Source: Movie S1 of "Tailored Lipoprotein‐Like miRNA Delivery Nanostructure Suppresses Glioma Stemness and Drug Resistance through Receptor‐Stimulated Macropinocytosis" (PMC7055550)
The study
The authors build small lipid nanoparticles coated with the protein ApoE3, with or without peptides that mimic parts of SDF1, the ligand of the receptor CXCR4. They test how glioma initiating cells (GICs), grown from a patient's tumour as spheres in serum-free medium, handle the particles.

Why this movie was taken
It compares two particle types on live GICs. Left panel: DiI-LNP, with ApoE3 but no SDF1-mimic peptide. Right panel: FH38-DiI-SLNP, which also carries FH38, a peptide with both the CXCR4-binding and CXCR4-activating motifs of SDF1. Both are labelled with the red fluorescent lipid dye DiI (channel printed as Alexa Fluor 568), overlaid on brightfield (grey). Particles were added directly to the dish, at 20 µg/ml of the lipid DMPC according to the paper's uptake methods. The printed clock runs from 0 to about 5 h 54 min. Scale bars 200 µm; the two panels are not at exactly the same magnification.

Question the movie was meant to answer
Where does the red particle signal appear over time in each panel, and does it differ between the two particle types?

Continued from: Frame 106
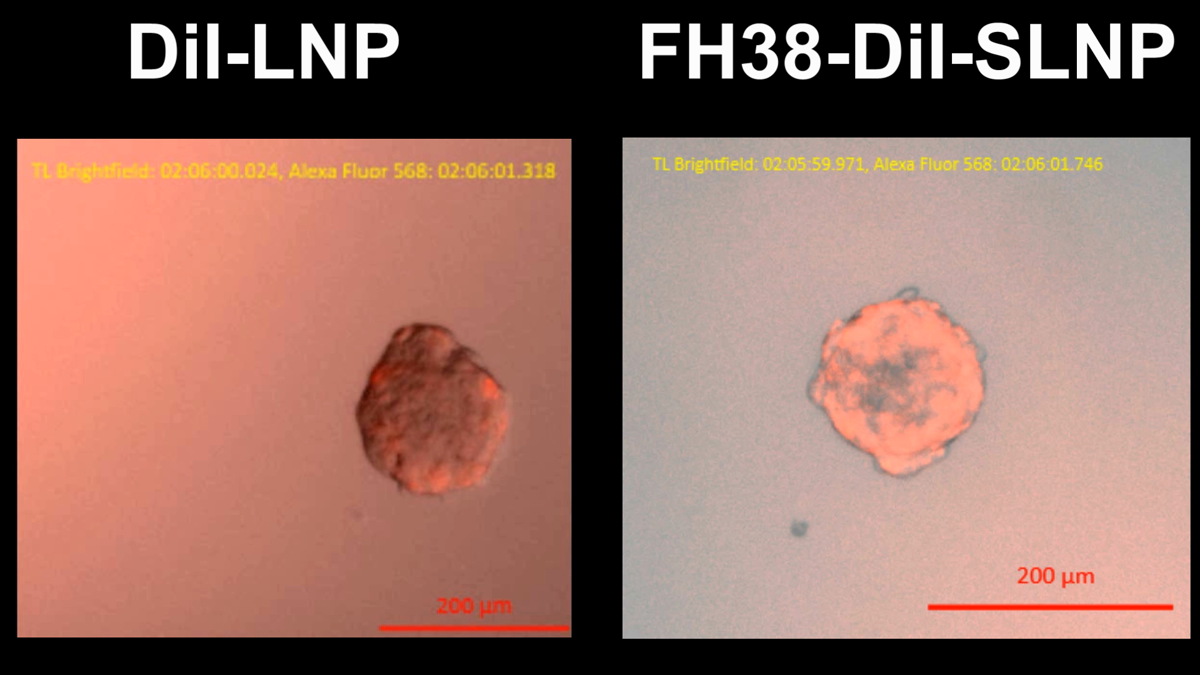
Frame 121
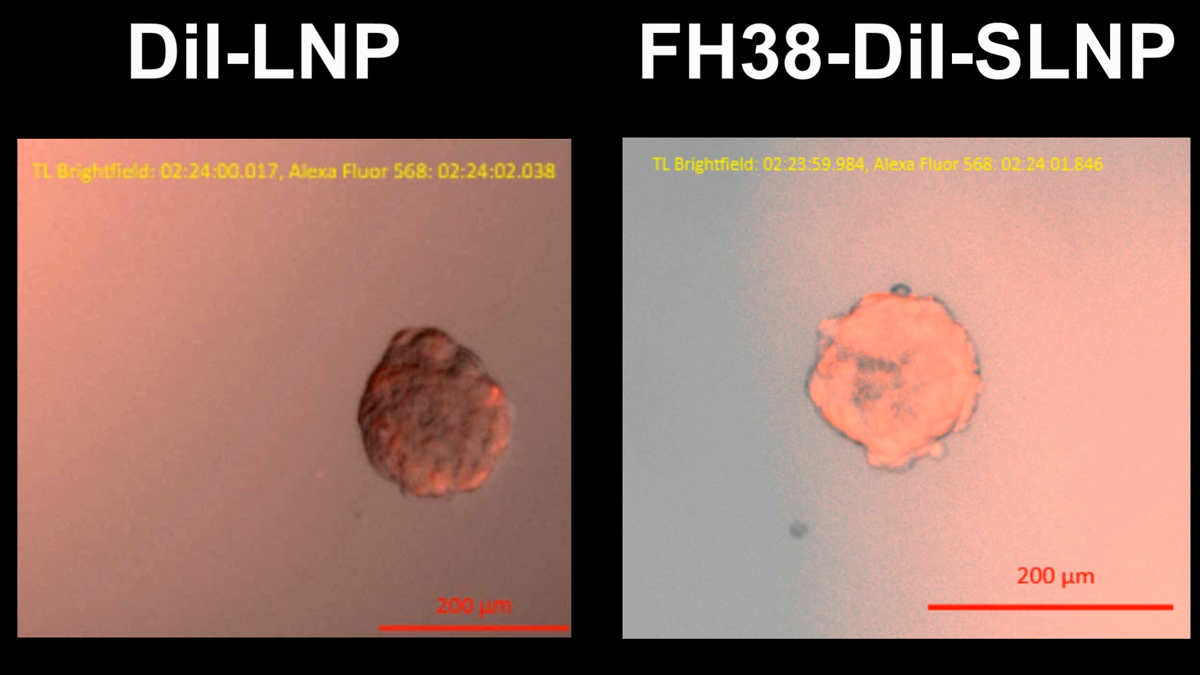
The FH38-treated sphere is probably still loading particle lipid, with label spreading into its weakly labelled interior. The branching DiI-poor gaps shrink stepwise by 2 h 18 min while the medium changes only modestly, so this filling is harder to blame on display scaling than earlier swings. Continued capture, seepage between cells or DiI transfer between membranes could each contribute, as could more label in overlying cells. By 2 h 24 min the medium signal is sharply uneven, so the last step is less reliable, but a small off-centre patch remains DiI-poor.

The rim keeps remodelling: the clear top protrusion stands upright, then shortens into a small knob, consistent with bleb retraction or a shifting loose cell. The base bulge flattens, while labelled bulges become distinct beside it and on the upper left flank, so particle-bearing cells also take part.

The sphere without FH38 is filling too, more faintly: about three quarters of its face now exceeds its fading medium. Its right flank and base remain strongest, and the spot beside its lobe fades, perhaps through rotation or focus. Slow ApoE-receptor or nonspecific capture by outer cells above and below the core would give this look.

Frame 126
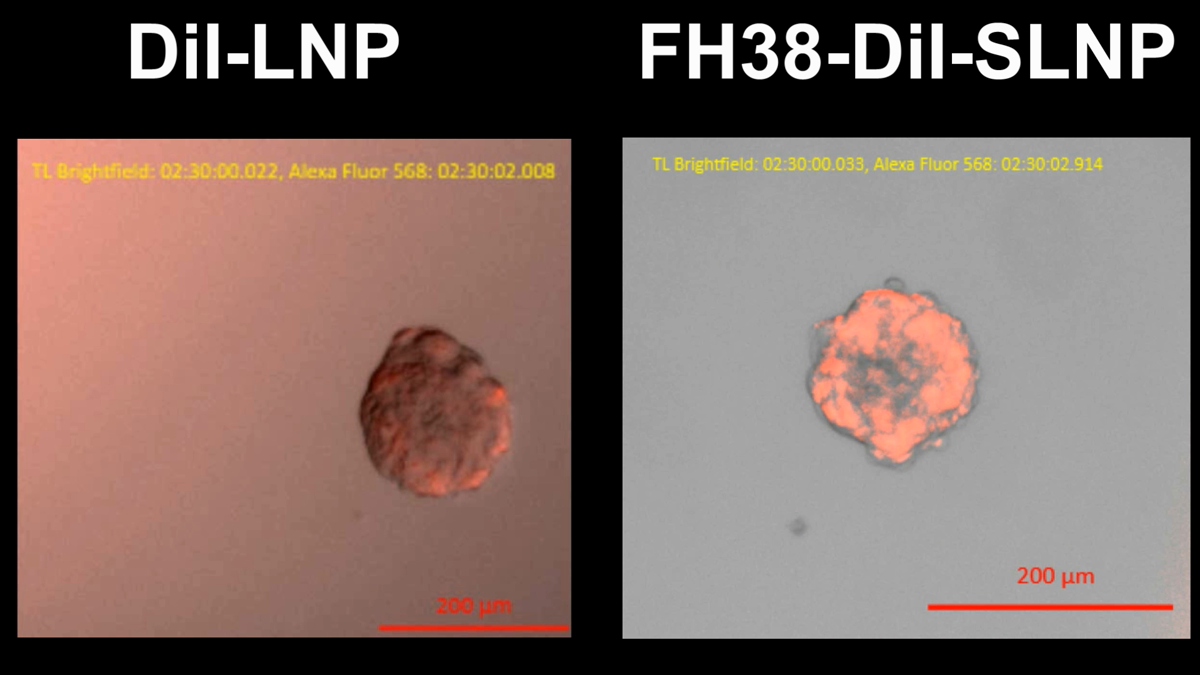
The FH38-treated cells are retaining particle lipid far above the level in the medium. As the display drops and the medium signal disappears, DiI stays strong in cell-sized patches packed around the sphere's outer zone. A similarly blank medium left only a few spots at 1 h 42 min, but a medium cut to nothing cannot show that the two displays match, so this comparison does not measure further loading.

The DiI-poor centre reappears in the same off-centre place, with gaps branching between the patches, so the interior filling I described at 2 h 24 min was at least partly display scaling. Limited passage inward remains the likeliest explanation, with dimming by dense tissue still possible.

The clear top knob persists without DiI, and the base bulge looks narrower and more pointed with its label concentrated inside a clear margin. Several small clear bulges now also stand on the upper right rim and beside the base, perhaps unlabelled blebs or thin cell edges.

The sphere without FH38 keeps its shape and its strong right flank and base, while about three quarters of its face stays above a medium that is still fading. It therefore retains broad, weaker label.

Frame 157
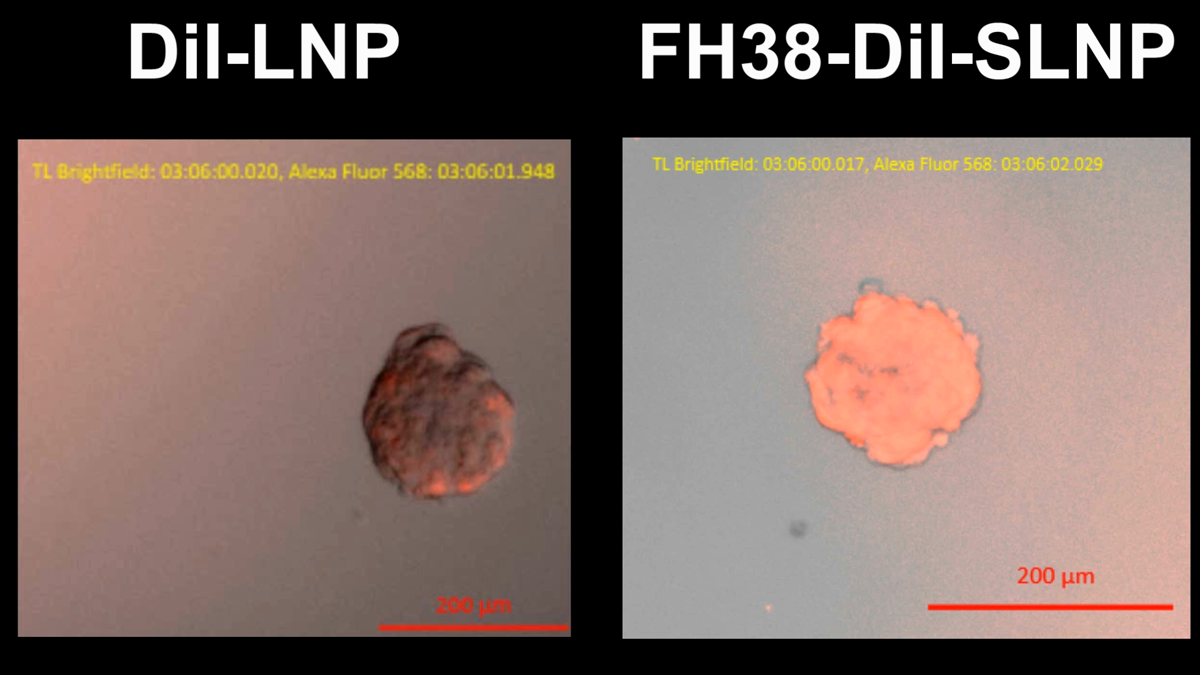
The FH38-treated sphere is probably still loading particle lipid, including in or over its DiI-poor interior. The gaps close, reopen by 2 h 48 min and close again, so much of this is display scaling. From 2 h 54 min, however, the centre matches the outer zone in DiI, whereas it was clearly weaker until then; scaling alone should not reorder them, although rolling or focus could. By 3 h 6 min only thin slits remain near the same off-centre site. Inward seepage, DiI transfer between membranes or heavier loading of overlying cells could produce this, so the case for a strongly excluded core weakens.

Small rounded bulges, some carrying DiI and some clear, now stud the rim, probably peripheral cells or blebs. The pointed base has rounded, while the clear top knob has swollen and shifted along the surface, still unlabelled.

The sphere without FH38 is capturing more too. Spots at its base strengthen, and nearly nine tenths of its face now exceeds a medium that keeps dimming, the opposite of what uniform scaling would produce. Its centre remains weaker than its edge, so here too the outer cells appear to lead. Its lobe again stands out above a deeper cleft.

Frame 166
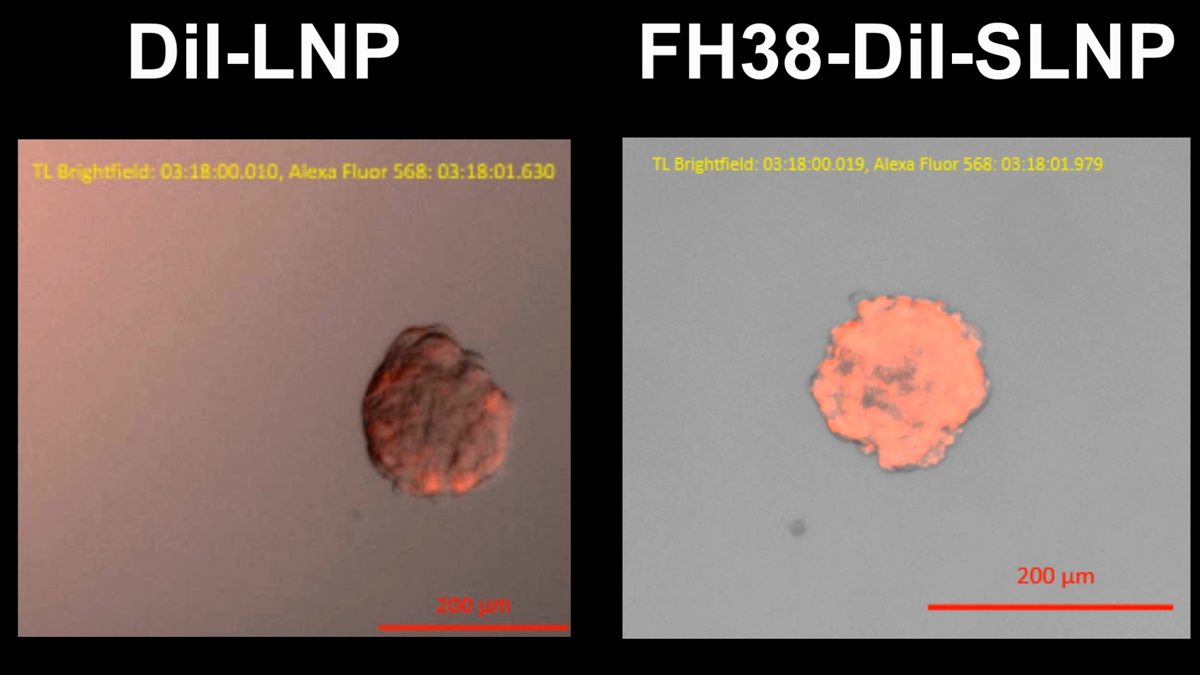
The FH38-treated cells are holding their particle lipid while the medium signal disappears from view. DiI still fills most of the sphere against a blank medium, so the cells are far richer than the fluid around them, but a medium cut to nothing gives no scale for judging further loading. The gaps reopen at the same off-centre site, so the near-closure at 3 h 6 min was partly display scaling. Their return to one place suggests a persistent group of poorly loaded cells, probably less accessible or lower in receptor, unless dense tissue dims them.

Thin clear margins and small clear bulges at the base and right rim show that the periphery is also unevenly loaded. The clear top knob leans over and flattens against the sphere, still unlabelled, consistent with a retracting bleb or shifting loose cell.

The sphere without FH38 keeps bright spots at its base and right flank, and about nine tenths of its face now stands above the medium. Its retained lipid is therefore widespread, though uneven and strongest in outer cells.

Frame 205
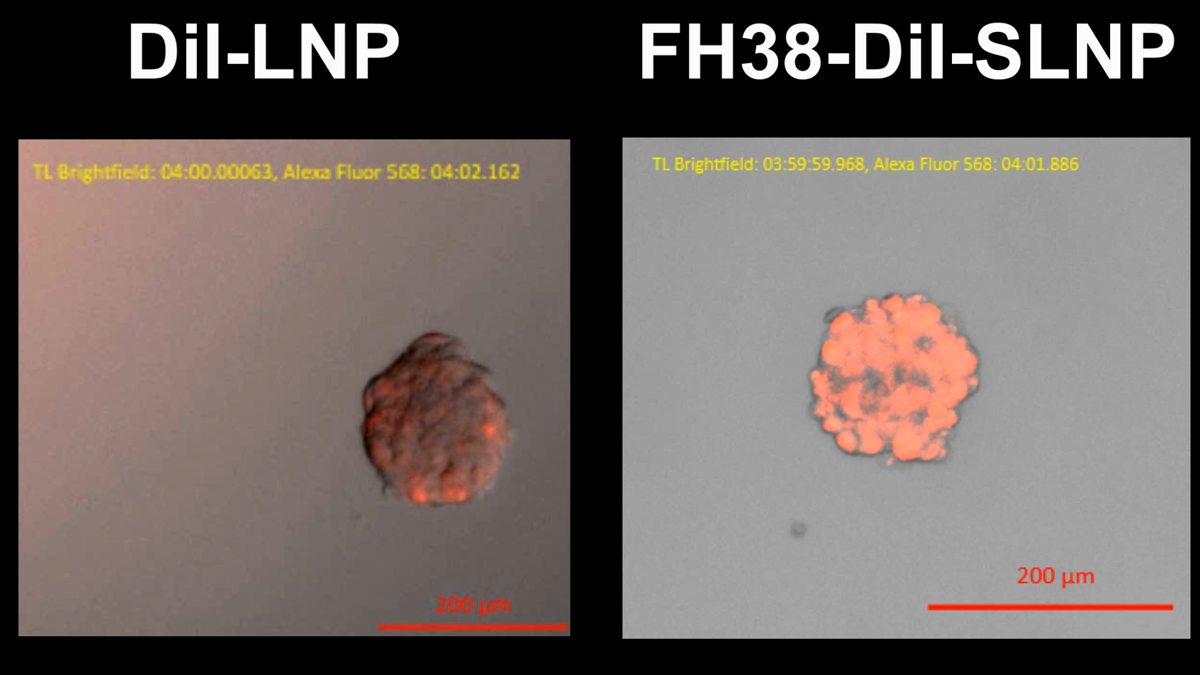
The FH38-treated cells are retaining particle lipid, but its distribution now looks like a mosaic of loaded cells rather than a shell around one poor core. DiI resolves into rounded, cell-sized patches. The off-centre gaps widen, partly close, then reopen, which again looks like display scaling. By 3 h 54 min, however, separate gaps have opened in the upper right and lower right, and they persist to 4 h. My 3 h 18 min emphasis on one poorly loaded group was therefore too narrow. Uneven receptor levels or access could explain the mosaic; cell rearrangement or a harsher display could also expose it. No further net loading can be shown.

The sphere also turns, by about 20° in the plane of view. This helps carry the unlabelled top knob, which rises again, onto the upper left flank, so it had not simply retracted. Small rounded bulges now scallop much of the rim, and the base bulge draws into a rounder outline, probably through cortical tension or cell rearrangement.

The sphere without FH38 keeps label across most of its face, further above its fading medium than before, so slow capture probably continues. It turns the opposite way by about 15°, carrying a right-flank spot downward as it becomes more distinct. Its lobe stands out again.

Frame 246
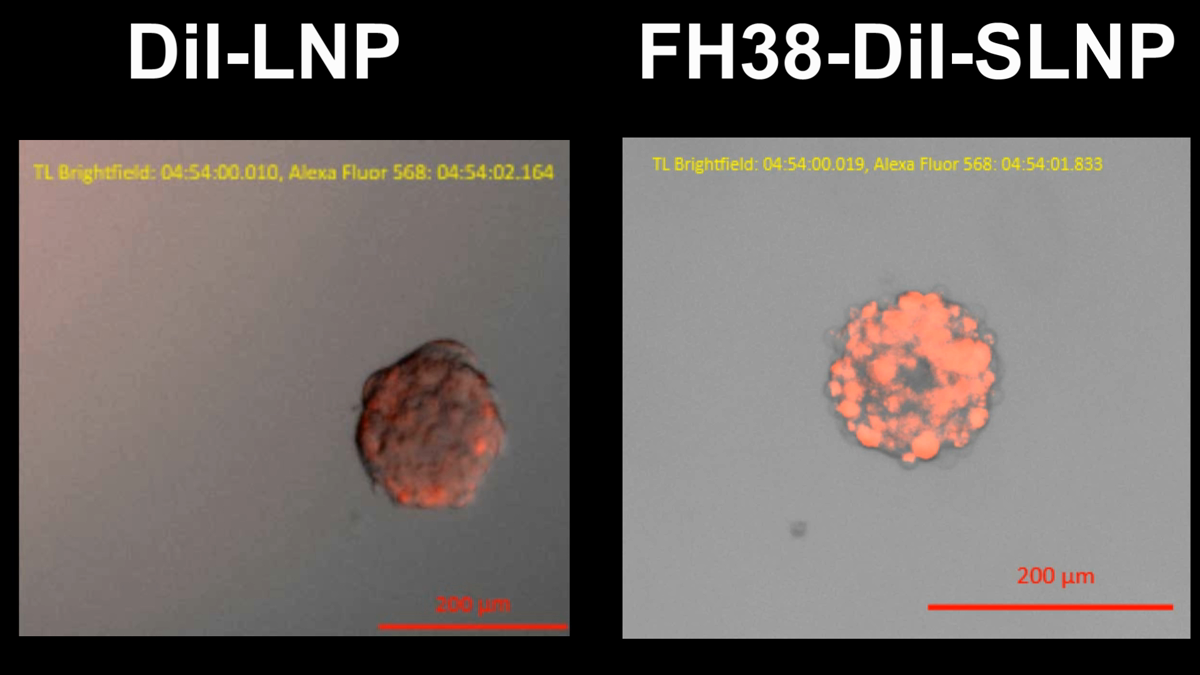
The FH38-treated sphere is turning back and forth while its cells retain particle lipid. Its earlier turn continues to about 4 h 12 min, then it swings back by about 14° within 18 minutes. Meanwhile the upper-right gap fades, the off-centre gaps change layout, and by 4 h 30 min a compact DiI-poor patch sits near the centre, where it persists. Because the layout changes as well as turns, rolling, cell movement or a focus shift probably contributes, so my earlier reading of a fixed group of poorly loaded cells is less secure. The wider gaps at 4 h 54 min may partly reflect a harsher display, and do not show lipid loss.

The outline rounds up as the base bulge is absorbed, and the unlabelled knob rises and then disappears. The small clear bulges, already present on parts of the rim, now fringe nearly all of it outside the loaded patches. This fits widespread blebbing, perhaps from cortical contraction or stress, though loosely attached cells or focus could contribute.

The sphere without FH38 turns another 15° or so by 4 h 24 min and then nearly stops, taking its right-flank spot lower and scattering its base label. Over nine tenths of its face exceeds a medium that has almost vanished, so its loading is broad by now.

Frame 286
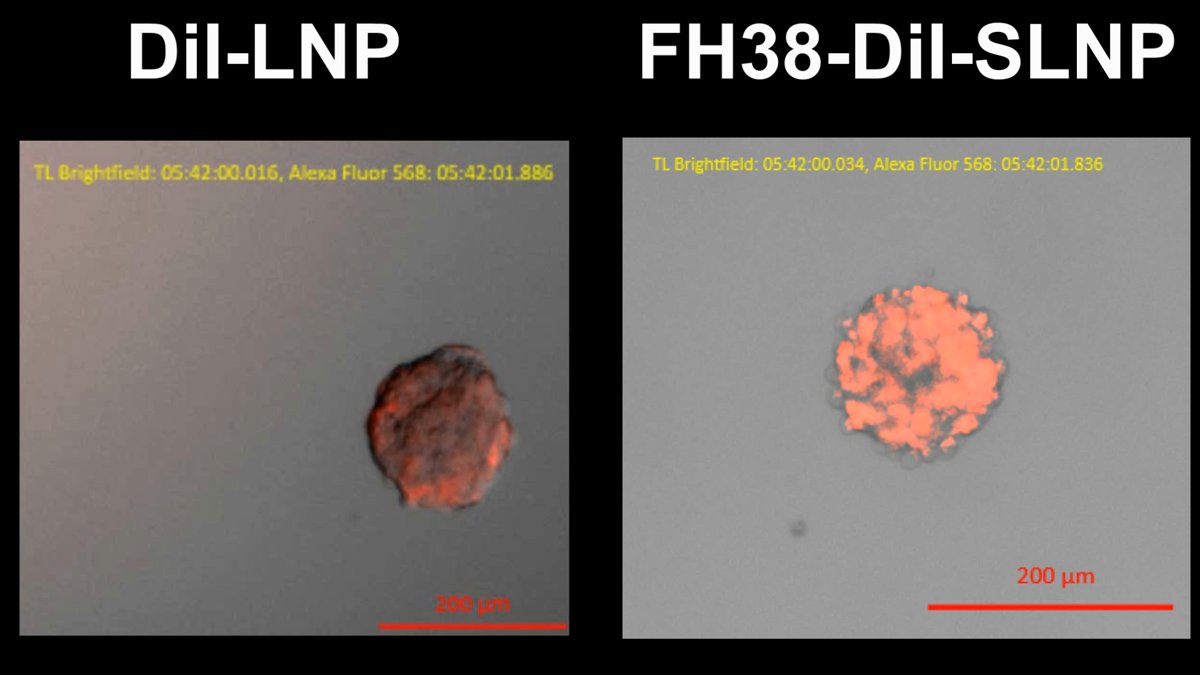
The FH38-treated cells still hold particle lipid far above the medium, and their separate rounded patches have merged into a near-continuous labelled area over the right half of the sphere. Most of this merging happens between 5 h and 5 h 6 min, when the large rounded patches at the base also lose their distinct outlines. The sphere turns only slightly in plane across that step, so a display change, out-of-plane rolling or a focus shift explains it better than a burst of endocytosis; the blank medium cannot exclude rescaling. A DiI-poor patch persists near the centre, with changing gaps to its left, so loading remains uneven even after nearly six hours.

Clear bulges still fringe the rim, but the sphere stays compact, so the stress I suggested at 4 h 54 min has not led to visible break-up.

The sphere without FH38 keeps label across about nine tenths of its face, clearer along its base and left flank, in a medium that has now faded from view. Its excess over the medium no longer rises steadily, so capture may be levelling off, although shifting display could hide a slow gain.

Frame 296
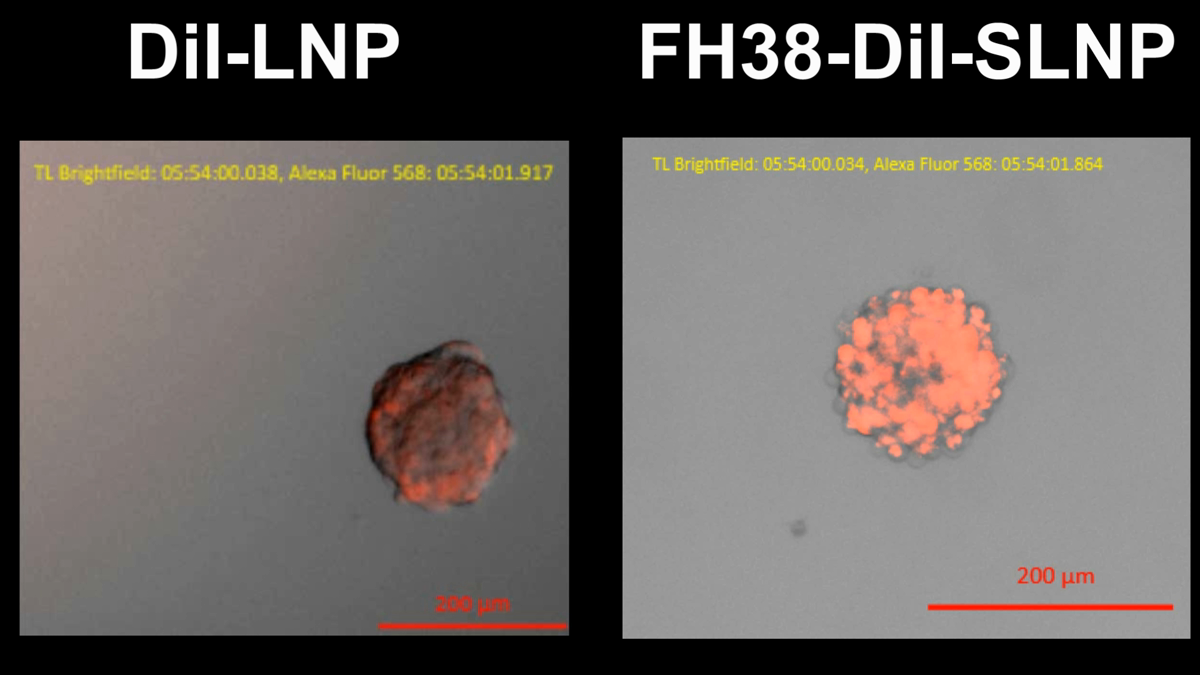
The FH38-treated cells end the recording still rich in particle lipid, with little sign of further net loading. Rounded, cell-sized DiI patches reappear along the upper right rim and base, mainly after 5 h 48 min, while the right interior stays merged. This return supports my view that the earlier merging came largely from focus, rolling or display rather than a burst of uptake. The compact central gap breaks into smaller branching gaps, so some interior cells remain poorly loaded or optically hidden. Clear bulges still fringe an intact sphere.

The sphere without FH38 also ends broadly labelled, strongest along its left flank and base, with its centre well above the medium. Its right-flank spot dims, probably through rotation or focus, and its lobe stands slightly higher.

Over six hours, FH38 particles gave earlier and faster-spreading DiI accumulation, consistent with CXCR4-assisted capture, but particles without FH38 came to label most of their sphere too, probably through ApoE receptors or nonspecific capture. The relative amounts cannot be read from these displays. With one sphere per condition, unequal display settings and no receptor blockade, this movie cannot establish that mechanism, full core penetration or microRNA delivery.

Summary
Glioma initiating cells form compact spheres, so particles reach the outer cells first. ApoE3 on both particles can engage LDL-family receptors; FH38 adds a possible CXCR4 handle. At time zero and 6 min both spheres were weaker in DiI than their medium. With FH38, the outer zone rose above the medium at about 30 min, with distinct spots at 36 min. Label exceeded the medium over half of the sphere's face by about 1 h 12 min and four fifths by 1 h 24 min, around a weaker interior. The interior approached the outer zone by about 3 h, and label resolved into a mosaic of cell-sized patches with gaps from about 4 h. Without FH38, edge label appeared at about 1 h 24 min, and the outer zone passed the medium near 1 h 36 min. It covered half of the face by 2 h and about nine tenths by 3 h 12 min, strongest at the flank and base. Both spheres turned slowly. Small clear bulges appeared on the FH38-treated rim from about 2 h 30 min and fringed nearly all of it after about 4 h 18 min. Display scaling probably caused most abrupt swings in the FH38 panel.

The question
The movie answers it partly. Both spheres accumulate DiI, first in outer cells and then across most of the visible face. With FH38 this happens about 45 to 70 minutes sooner, and at 2 h 6 min that sphere stands much further above its medium. By the end the difference is less one of extent, since both are broadly labelled; the FH38-treated sphere looks stronger, but the displays are unequal and shifting. The frames at 1 h 24 min to 2 h 6 min show the difference best. Saturated frames, including 6, 42 and 1 h 48 min, and frames with the medium cut to nothing are poor evidence for amount. One sphere per condition prevents any general rate. Projected signal cannot separate surface-bound from internalised particles or prove core penetration, and without receptor blockade CXCR4's role remains inferred.

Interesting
Loading in the FH38-treated sphere is a mosaic, with strongly labelled patches beside DiI-poor gaps at 5 h 54 min. The cells may differ in CXCR4 or ApoE-receptor level, or in access to particles. I am fairly sure of the unevenness, but not of its cause, and rotation shows that gaps need not stay with one place. Confocal sections with receptor staining, and flow cytometry of dissociated spheres, would test this.

Clear bulges spread around the FH38-treated rim from about 2 h 30 min, with no comparable fringe on the other sphere, although that panel has different contrast and magnification. They could be blebs, whose inflation in other cells depends on actomyosin contraction (PMC9337749), perhaps driven here by CXCR4 signalling, or by stress, lipid load or imaging light. Confidence is moderate for the bulges and low for the cause. Untreated imaged spheres, a CXCR4 antagonist, myosin inhibition and caspase or viability dyes would separate these.

The lobe on the sphere without FH38 is distinct at 0 but nearly absorbed by 5 h 54 min. Adhesion and cortical tension may fuse cell groups, although this sphere turned by about 25–30° between about 3 h and 4 h 24 min, so rotation may account for part of it. Confidence is low to moderate; three-dimensional imaging with labelled nuclei, with and without cadherin or myosin inhibition, would tell.

